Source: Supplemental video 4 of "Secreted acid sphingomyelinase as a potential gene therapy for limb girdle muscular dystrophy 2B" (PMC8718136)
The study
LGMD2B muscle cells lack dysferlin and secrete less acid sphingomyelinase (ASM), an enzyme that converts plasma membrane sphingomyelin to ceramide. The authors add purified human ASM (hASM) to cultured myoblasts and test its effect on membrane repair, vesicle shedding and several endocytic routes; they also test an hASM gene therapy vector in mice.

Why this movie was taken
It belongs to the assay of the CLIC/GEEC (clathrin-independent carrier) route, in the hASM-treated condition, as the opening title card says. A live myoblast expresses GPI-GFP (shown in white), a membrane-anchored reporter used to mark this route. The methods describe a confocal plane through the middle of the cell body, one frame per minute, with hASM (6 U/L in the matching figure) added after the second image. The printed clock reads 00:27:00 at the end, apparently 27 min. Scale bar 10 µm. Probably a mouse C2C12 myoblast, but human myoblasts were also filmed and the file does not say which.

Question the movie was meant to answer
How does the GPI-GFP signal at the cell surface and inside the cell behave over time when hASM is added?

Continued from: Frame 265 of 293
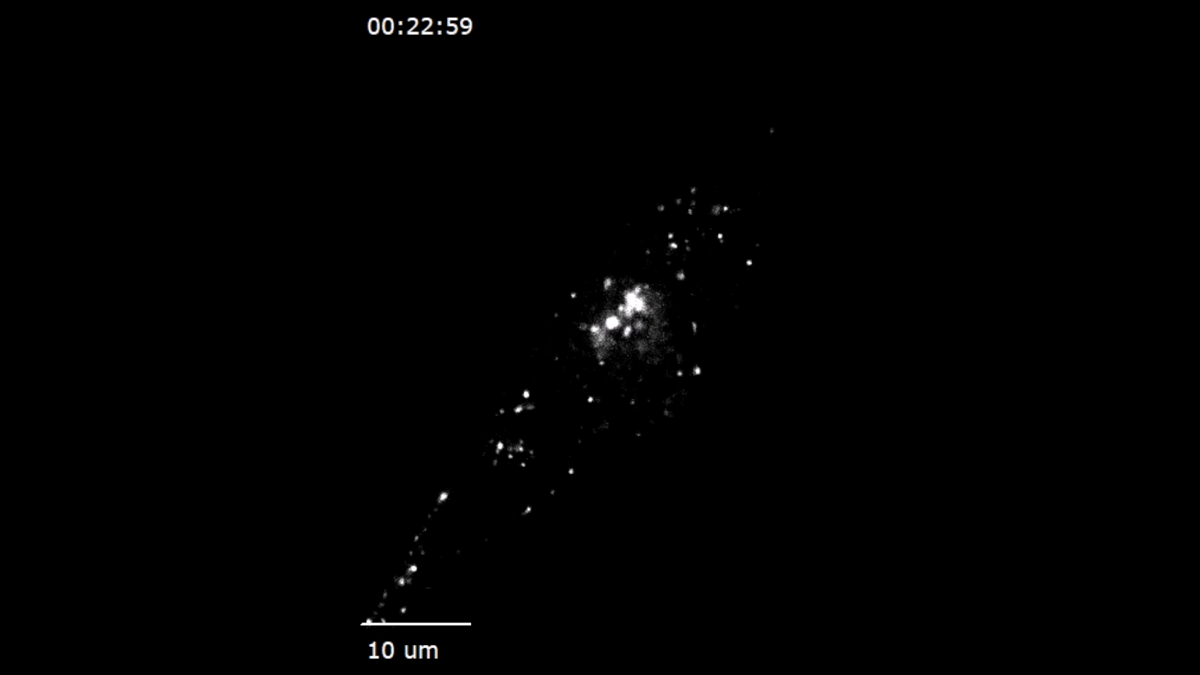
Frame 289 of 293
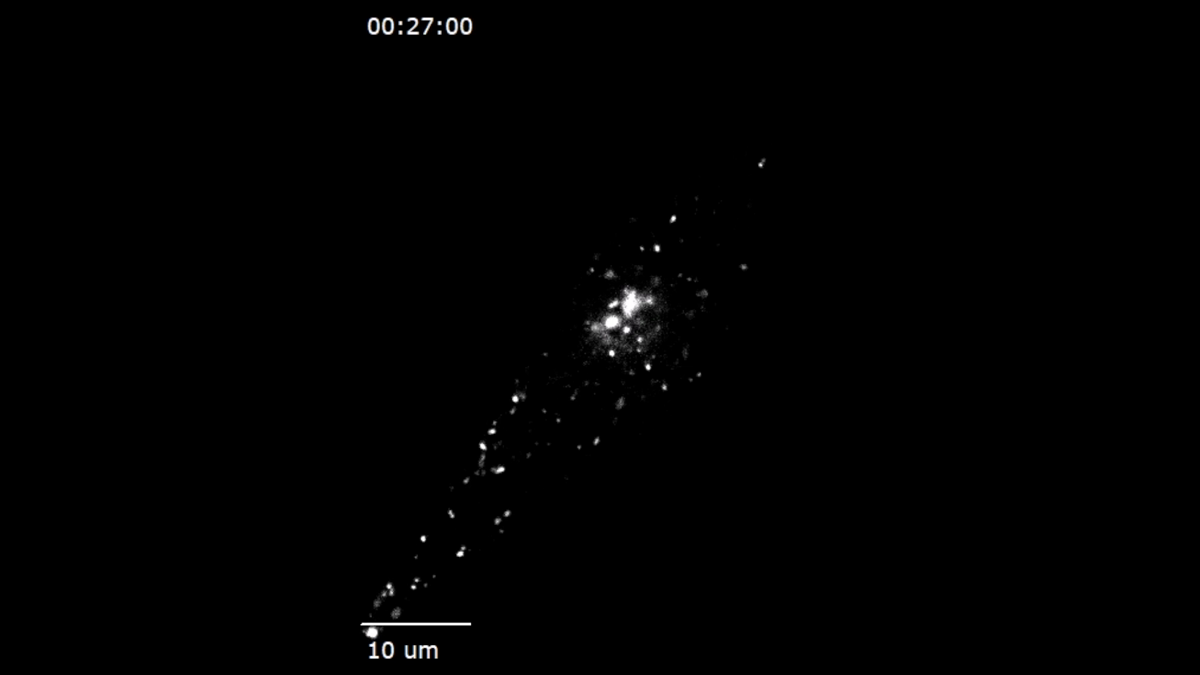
The myoblast ends the recording in the same redistributed state: GPI-GFP does not rebuild a continuous rim, and the deep compartment keeps its main rounded body and neighbouring clump, with only smaller satellites changing. This supports a lasting rearrangement of that hub, whether recycling endosomes or Golgi.

Peripheral endosomes keep shifting without a lasting inward drift. They are faint and scattered through the process at 25 min, then brighter and strung in two loose rows along it by 27 min, so the late sparseness did not deepen. These rows lie mostly 1-2 µm inside the former rim, as expected for endosomes more than for surface remnants unless the process has narrowed. Some at 26 min are drawn out, perhaps tubules or endosomes moving during the scan. At the process tip, a body about 1 µm across becomes prominent from 25 min and stays, perhaps endosomes collecting at the end of microtubule tracks, or leftover or shed membrane.

Over 27 min, then, the surface reporter fell below detection while the internal reporter dimmed but persisted, consistent with net uptake after hASM. In the companion movie an untreated cell keeps a continuous rim for 19 min, so such rapid clearing is not simply what any imaged cell does. One cell of each kind cannot prove that hASM caused it or exclude some shedding.

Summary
The myoblast distributes GPI-GFP, a lipid-anchored outer-leaflet protein, through uptake, return and new delivery. hASM converts outer-leaflet sphingomyelin to ceramide, which may favour inward budding. At 0 min, the reporter forms a nearly continuous rim and a deep cluster, probably Golgi or recycling endosomes, with scattered puncta. The 1 min image appears to graze the surface; by 2 min, just after hASM, the rim is back in view but 40-55% dimmer, with the cluster and the neighbour dimmer too.

From 2 to 5 min the rim loses 70-90% of its signal while the largest puncta brighten without becoming more numerous. By about 8 min only a faint trace remains, then scattered spots. From 11 to 27 min the rim does not return, while puncta regroup between cell body and process without lasting inward drift. The deep compartment stays in place, changing from bars and dots to a few larger bodies by 19 min. These changes fit net uptake followed by redistribution among internal compartments, but individual budding events are not resolved, and visible internal gain is far smaller than the loss at the rim.

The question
After hASM addition, surface GPI-GFP falls below detection within about 9 min, and internal GPI-GFP persists, dimmer, as bright puncta and a deep cluster. Frames 121 and 139 show the starting rim, frame 157 its fading with brighter puncta, frame 193 its absence, and frames 229 and 289 the lasting redistributed state. The untreated cell in Supplemental video 3 behaves differently: its rim stays continuous for 19 min, losing roughly a quarter to two fifths of its brightness, and its deep cluster loses about a fifth. The movie therefore answers the descriptive question clearly for this cell, and the comparison supports faster surface loss with hASM. It shows only partly that the surface pool was internalized: the cluster and some puncta predate hASM, and bleaching, focal change or shedding could contribute. One cell per condition, with imaging settings unknown, cannot prove that hASM accelerated uptake, and neither movie shows that CLIC/GEEC carried it; replicates and pathway tests must decide that.

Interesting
1. Puncta in the process sometimes line its flanks, where the rim had been: near 21 min (frame 253) about 60% lie within 1 µm of the former edge, against about 30% expected by chance, but by 27 min (frame 289) the excess is gone. That changeability fits mobile endosomes better than fixed, ceramide-rich surface patches. I am unsure, since the process may have narrowed. Antibody to GFP on unpermeabilized cells, or PI-PLC to strip exposed anchors, would separate these.

2. The deep compartment consolidates into a rounded body of about 1.3 µm and a clump of about 2 µm by 19 min and remains so. Endosomes may be fusing in a recycling hub, or Golgi elements may be rounding up. The change is fairly clear; its identity is not. Golgi and Rab11 markers in z-stacks, with and without hASM, would test it.

3. Reporter seems to be lost as well as moved. Total signal from the cell in the imaged plane falls about 75-80% between 2 and 10 min, against about 20% in the untreated movie, and the dim neighbour loses its edge and then nearly all its speckles over the same period. Shedding, quenching, focus change or stronger bleaching could remove signal beyond uptake, and very faint signal is cut off by the display. I am confident of the fading, not its cause. Whole-volume fluorescence, unlit and enzyme-free controls, and GFP assay of the medium would give a balance sheet.

